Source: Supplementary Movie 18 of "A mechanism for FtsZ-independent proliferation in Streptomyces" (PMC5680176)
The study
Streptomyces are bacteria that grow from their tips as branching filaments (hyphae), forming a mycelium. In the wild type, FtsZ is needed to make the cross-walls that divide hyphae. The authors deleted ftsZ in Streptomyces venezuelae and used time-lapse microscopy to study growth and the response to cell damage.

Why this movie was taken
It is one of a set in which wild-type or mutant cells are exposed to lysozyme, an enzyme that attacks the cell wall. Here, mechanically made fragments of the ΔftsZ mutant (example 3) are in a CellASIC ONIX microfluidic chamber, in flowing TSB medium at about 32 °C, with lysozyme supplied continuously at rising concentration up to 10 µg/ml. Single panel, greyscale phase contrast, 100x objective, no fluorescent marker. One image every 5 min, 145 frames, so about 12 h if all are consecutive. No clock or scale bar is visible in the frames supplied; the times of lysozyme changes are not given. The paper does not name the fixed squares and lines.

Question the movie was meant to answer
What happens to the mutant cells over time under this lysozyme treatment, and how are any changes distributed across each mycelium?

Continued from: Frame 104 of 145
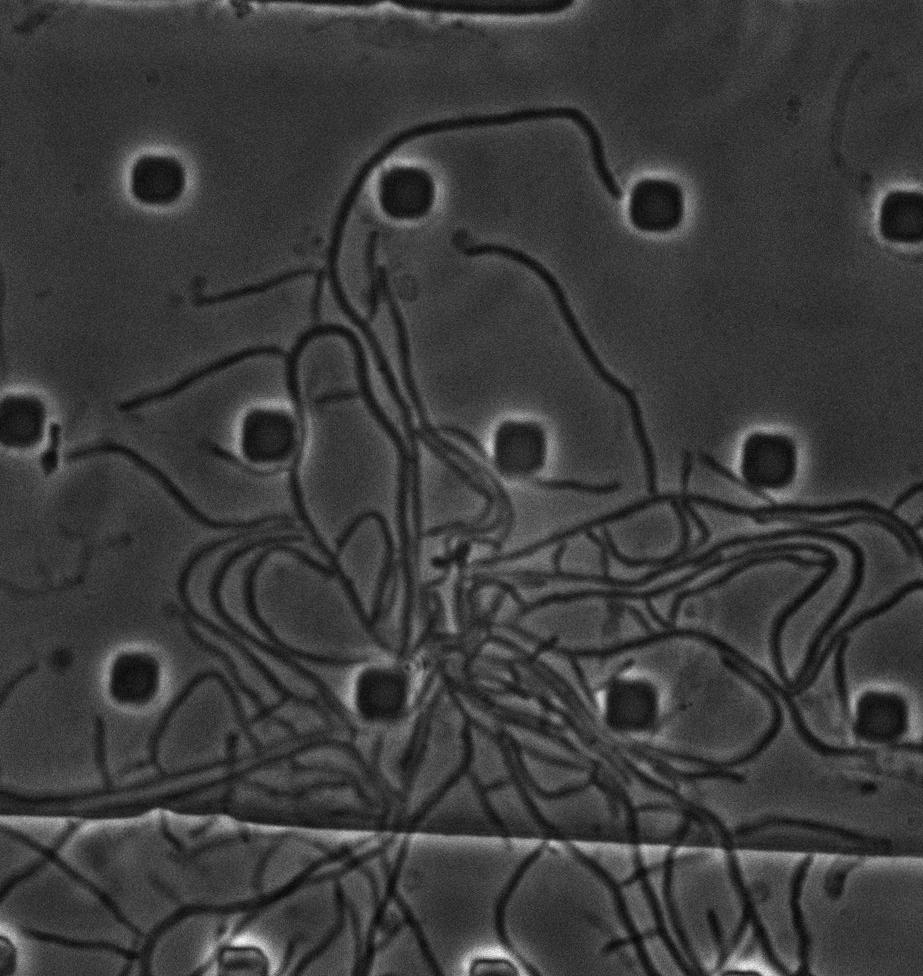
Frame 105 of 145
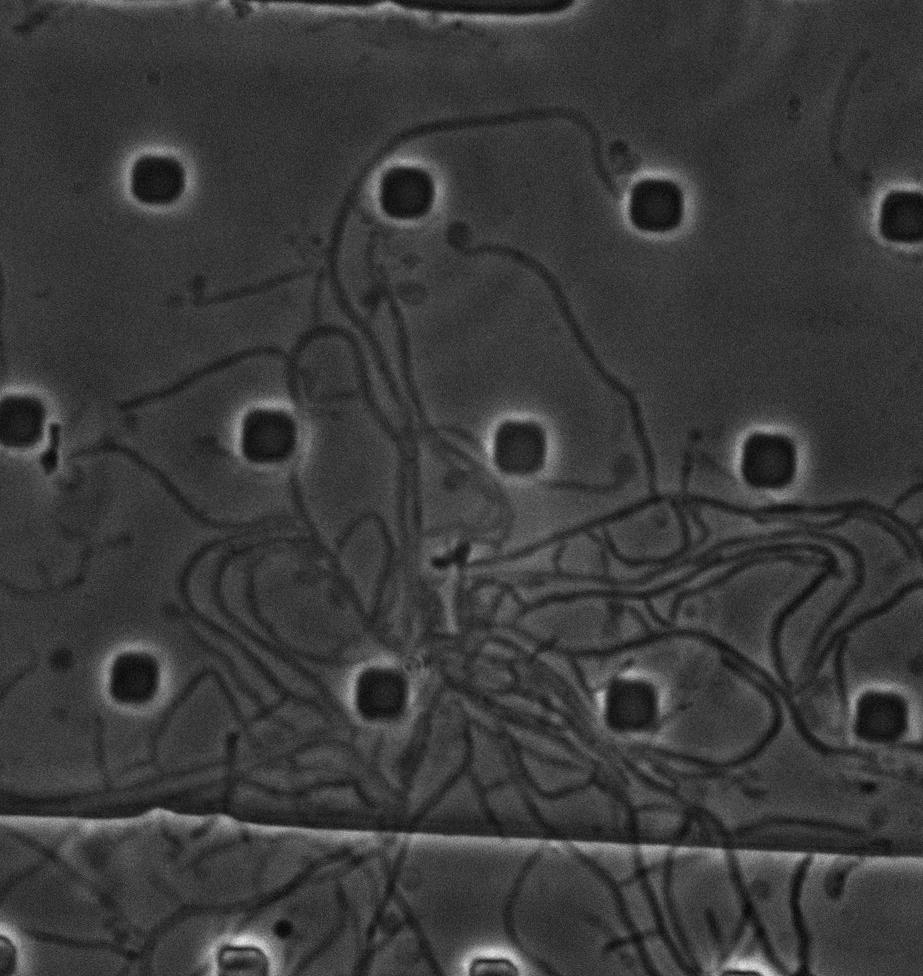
The mycelium is now losing its contents on a large scale, but unevenly. Within 5 min the upward leading hypha pales along nearly its whole length as a rounded body appears beside its tip. The loop, the paired central hyphae, the left bowed hyphae and many lower-left filaments fade too. More bodies lie near short branches by the upper pillars. Lysozyme-weakened wall is probably giving way at many sites, letting cytoplasm out. Some hyphae stay dark, so defocus cannot explain the paling.

The upper right-hand branch and shoulder branch lag but are not spared: the body at the branch's tip enlarges, and both hyphae have lost a large part of their phase contrast, while several long right-hand hyphae remain darker. The sharpest contrast is on the parent filament itself. Its static upper end and short side branch stay as dark as before, while the stem directly below has paled. Continuous open cytoplasm should let a breach drain through that border, so something is probably holding contents back. Cross-membranes that block protein movement in Streptomyces coelicolor also form without FtsZ (PMC4909990) and are a good candidate; a plug is possible. Slow leakage cannot be excluded from one frame, but a lasting border would favour a barrier.

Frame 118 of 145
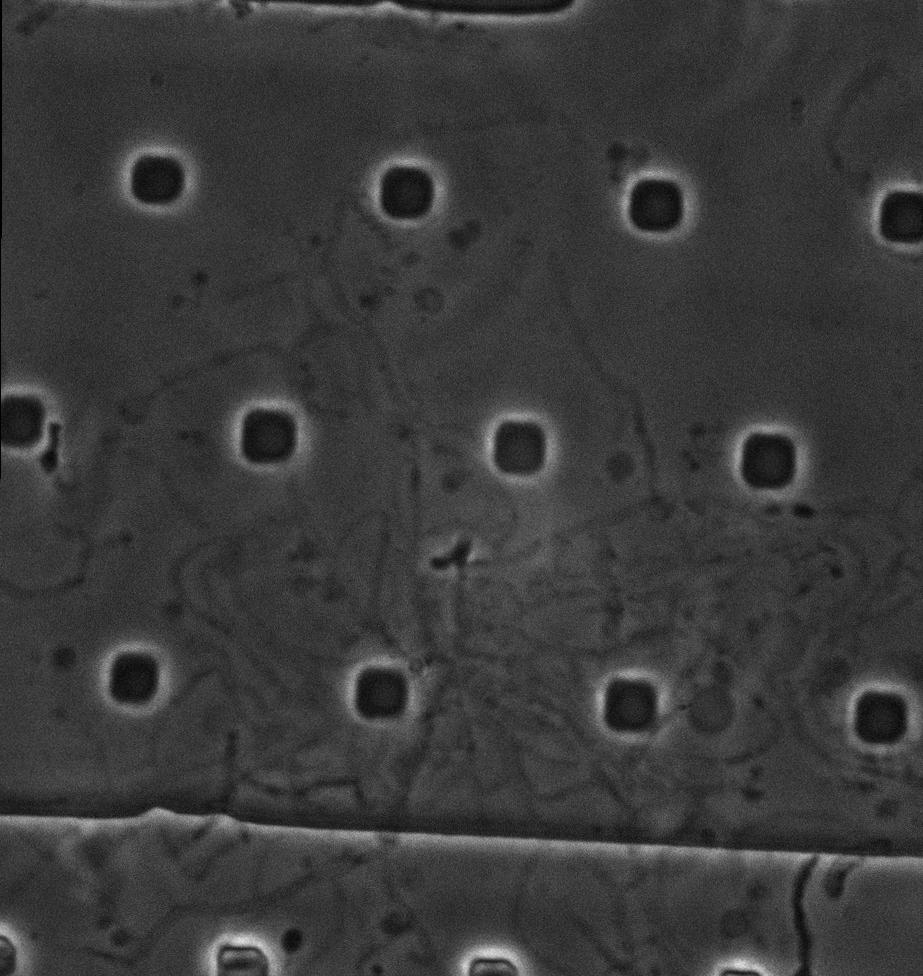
The mycelium's collapse becomes nearly complete, most of it within 10 minutes, but short pieces of hypha keep their contents. By frame 107 the upper right-hand branch and most of the right-hand hyphae that had stayed dark have paled, so for them survival was mainly delay. One kinked right-hand hypha stays dark while its neighbours empty, then pales by frame 109, leaving a short remnant that dwindles.

Two retained pieces behave differently. The parent's forked upper end stays fully dark above its emptied stem, and from frame 106 a short segment of a right-hand hypha near the middle pillar stands out dark between paled stretches. Both are unchanged at frame 118, over an hour after their neighbours emptied. Such lasting, sharp borders favour real barriers, perhaps cross-membranes, though darkness alone does not prove viability. The dark filament at the lower right and parts of two left-hand fragments are different again: they are original pieces that never grew.

A body beside the lower right pillar appears at frame 106, enlarges and is elongated by 107, then rounds up and swells slightly, as expected for membrane-bound cytoplasm freed from its wall. A fainter one appears beside the kinked hypha as it pales, then fades, probably bursting or dispersing. The empty outlines also fade, and no regrowth is visible.

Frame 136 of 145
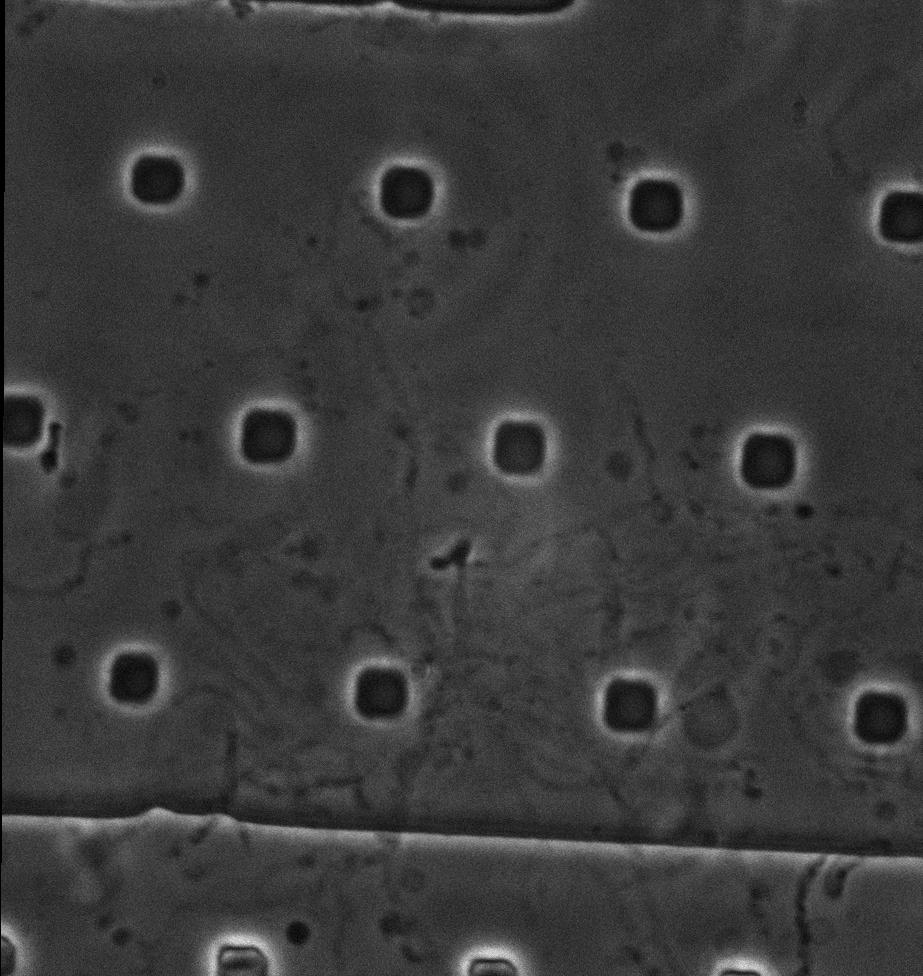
The emptied mycelium is now being dismantled slowly, while the two retained hyphal pieces persist. Over these 90 min the empty outlines fade and break into dotted remnants. The left-going arc is largely lost by about frame 127, and much of the upper right-hand outline has gone by frame 136. Lysozyme is probably digesting the remaining peptidoglycan while residual cytoplasm disperses, which is much slower than the initial emptying because turgor no longer drives it.

The lower-right filament, an original fragment that never grew, now ruptures too. A rounded body appears against its flank at about frame 123, and the filament thins, pales and becomes beaded over the next frames. It had therefore kept contents and some turgor for hours beyond the mycelium's collapse, perhaps because non-growing wall gives way later.

The large body beside the lower right pillar swells by roughly a fifth in diameter while its contrast falls, so it is probably taking up water and diluting its contents; contact with a smaller body that disappears could add material. That is swelling, not evidence of growth. The forked upper end of the parent and the short right-hand segment stay as dark as before. They are retained hypha rather than debris, and probably sealed, but neither extends, so their viability is unproven.

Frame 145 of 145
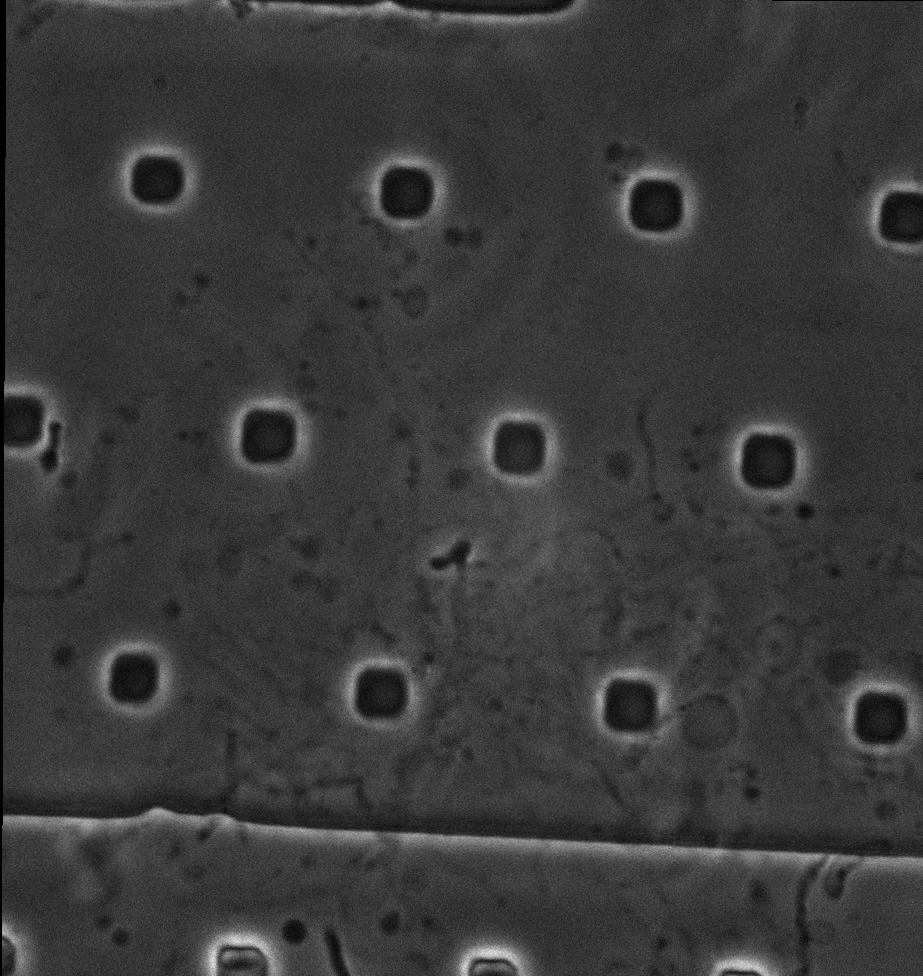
A living hypha appears in the final 15-20 min: a phase-dark filament enters the bottom edge, beyond the barrier, at frame 142 and extends through frame 145. Its tip gains a similar length in every 5 min interval, at nearly the rate of the mycelium's free tips before arrest, while the shaft behind it mostly holds its place. That is tip growth rather than a fragment carried by flow. So a hypha is inserting apical wall over three hours after the collapse. Its base lies out of view, so it could be a surviving part of this mycelium or come from another fragment, and the lysozyme level at that moment is unknown.

The visible mycelium shows no recovery. Empty outlines above and between the lower pillars keep fading, leaving scattered dots, while a thin remnant beside the middle right-hand pillar shifts and curves without lengthening clearly, as expected of slack, turgor-free wall. The large rounded body, now a faint disc, has stopped swelling and none divides, so nothing suggests wall-less proliferation. The parent's forked end and the short right-hand segment stay dark but do not grow.

Overall, ordinary branching growth gave way to mycelium-wide arrest, then rupture and emptying of nearly every visible hypha within about 20 min. Retained pieces show that contents were not lost everywhere.

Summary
*Streptomyces* hyphae are turgid, walled tubes that insert new wall at their tips, probably organised by DivIVA. Only one fragment in view at the start clearly grew. It extended from one end and branched from its flanks from about 1 h (frame 13), then added second-order branches from about 4 h 30 min (frame 55). Free tips kept extending while blocked ones buckled their hyphae, so turgor and wall strength held. Tip growth nearly stopped across the visible mycelium between about 7 h 50 min and 8 h 15 min (frames 95–100), and the hyphae slightly shrank or relaxed by 8 h 30 min. At 8 h 35 min several young tips extruded rounded bodies, probably cytoplasm escaping through lysozyme-weakened wall. Most hyphae lost contents by about 8 h 50 min, and the kinked right-hand one paled by 9 h. Two short pieces of hypha stayed dark to the end. Wall remnants decayed until 12 h; one original fragment that never grew ruptured only at about 10 h 10 min. From about 11 h 45 min (frame 142) a phase-dark hypha grew into view from beyond the bottom edge, at nearly the earlier tip-growth rate.

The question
The movie answers this well for the visible mycelium. It shows normal growth, then widespread arrest (95–100), tip rupture (104), patchy emptying (105) and near-total collapse (107–109). Collapse spread across young and old hyphae, with some right-hand hyphae lagging by minutes. Damage was nearly, but not entirely, mycelium-wide: the parent's static upper end with its short branch, and a short segment of a right-hand hypha, kept their contents beside emptied stretches for over three hours. Neither regrew by 12 h. The hypha that entered at the end shows that something in the chamber could still grow, but its origin is out of view. Companion movies help. At the same maximum dose, another ΔftsZ mycelium also emptied almost together while other hyphae in that chamber kept growing; in a pulsed treatment, retained dark segments resumed growth. A wild-type example at higher maximum dose swelled and paled mainly in end stretches of hyphae, some with sharp borders. Cytoplasmic continuity and simultaneous enzyme attack still cannot be separated here without lysozyme timing.

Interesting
1. The retained pieces are probably sealed compartments. The parent's stem, still dark at frame 103, emptied by frame 105 with the rest, while the forked end just above it did not change. Cross-membranes form in an ftsZ-deleted *Streptomyces coelicolor* without cross-walls, and some cross-membranes block protein diffusion (PMC4909990), so they could explain the borders; a plug is the alternative. Confidence is moderate. Membrane dye, photobleaching across the border and washout of lysozyme would test sealing and survival.

2. Growth stopped about 20–40 min before visible rupture, with slight shrinkage. Partial turgor loss, perhaps from a hidden break, is possible. The arrest is clear, its cause uncertain. The fragment that had not grown outlasted the growing mycelium by over an hour, so actively growing wall may be more vulnerable. Time-stamped lysozyme steps, a voltage-sensitive dye and osmotic support would help.

3. Several branches arose on the outside of bends, as reported in other *Streptomyces* work (PMC3297577), and two leading tips turned shortly before arrest. Curvature may help place DivIVA, while turning may reflect off-centre growth or early wall stress. Both links are tentative. DivIVA-fluorescent fusions and a fluorescent wall label, in bent channels with and without lysozyme, would test them.

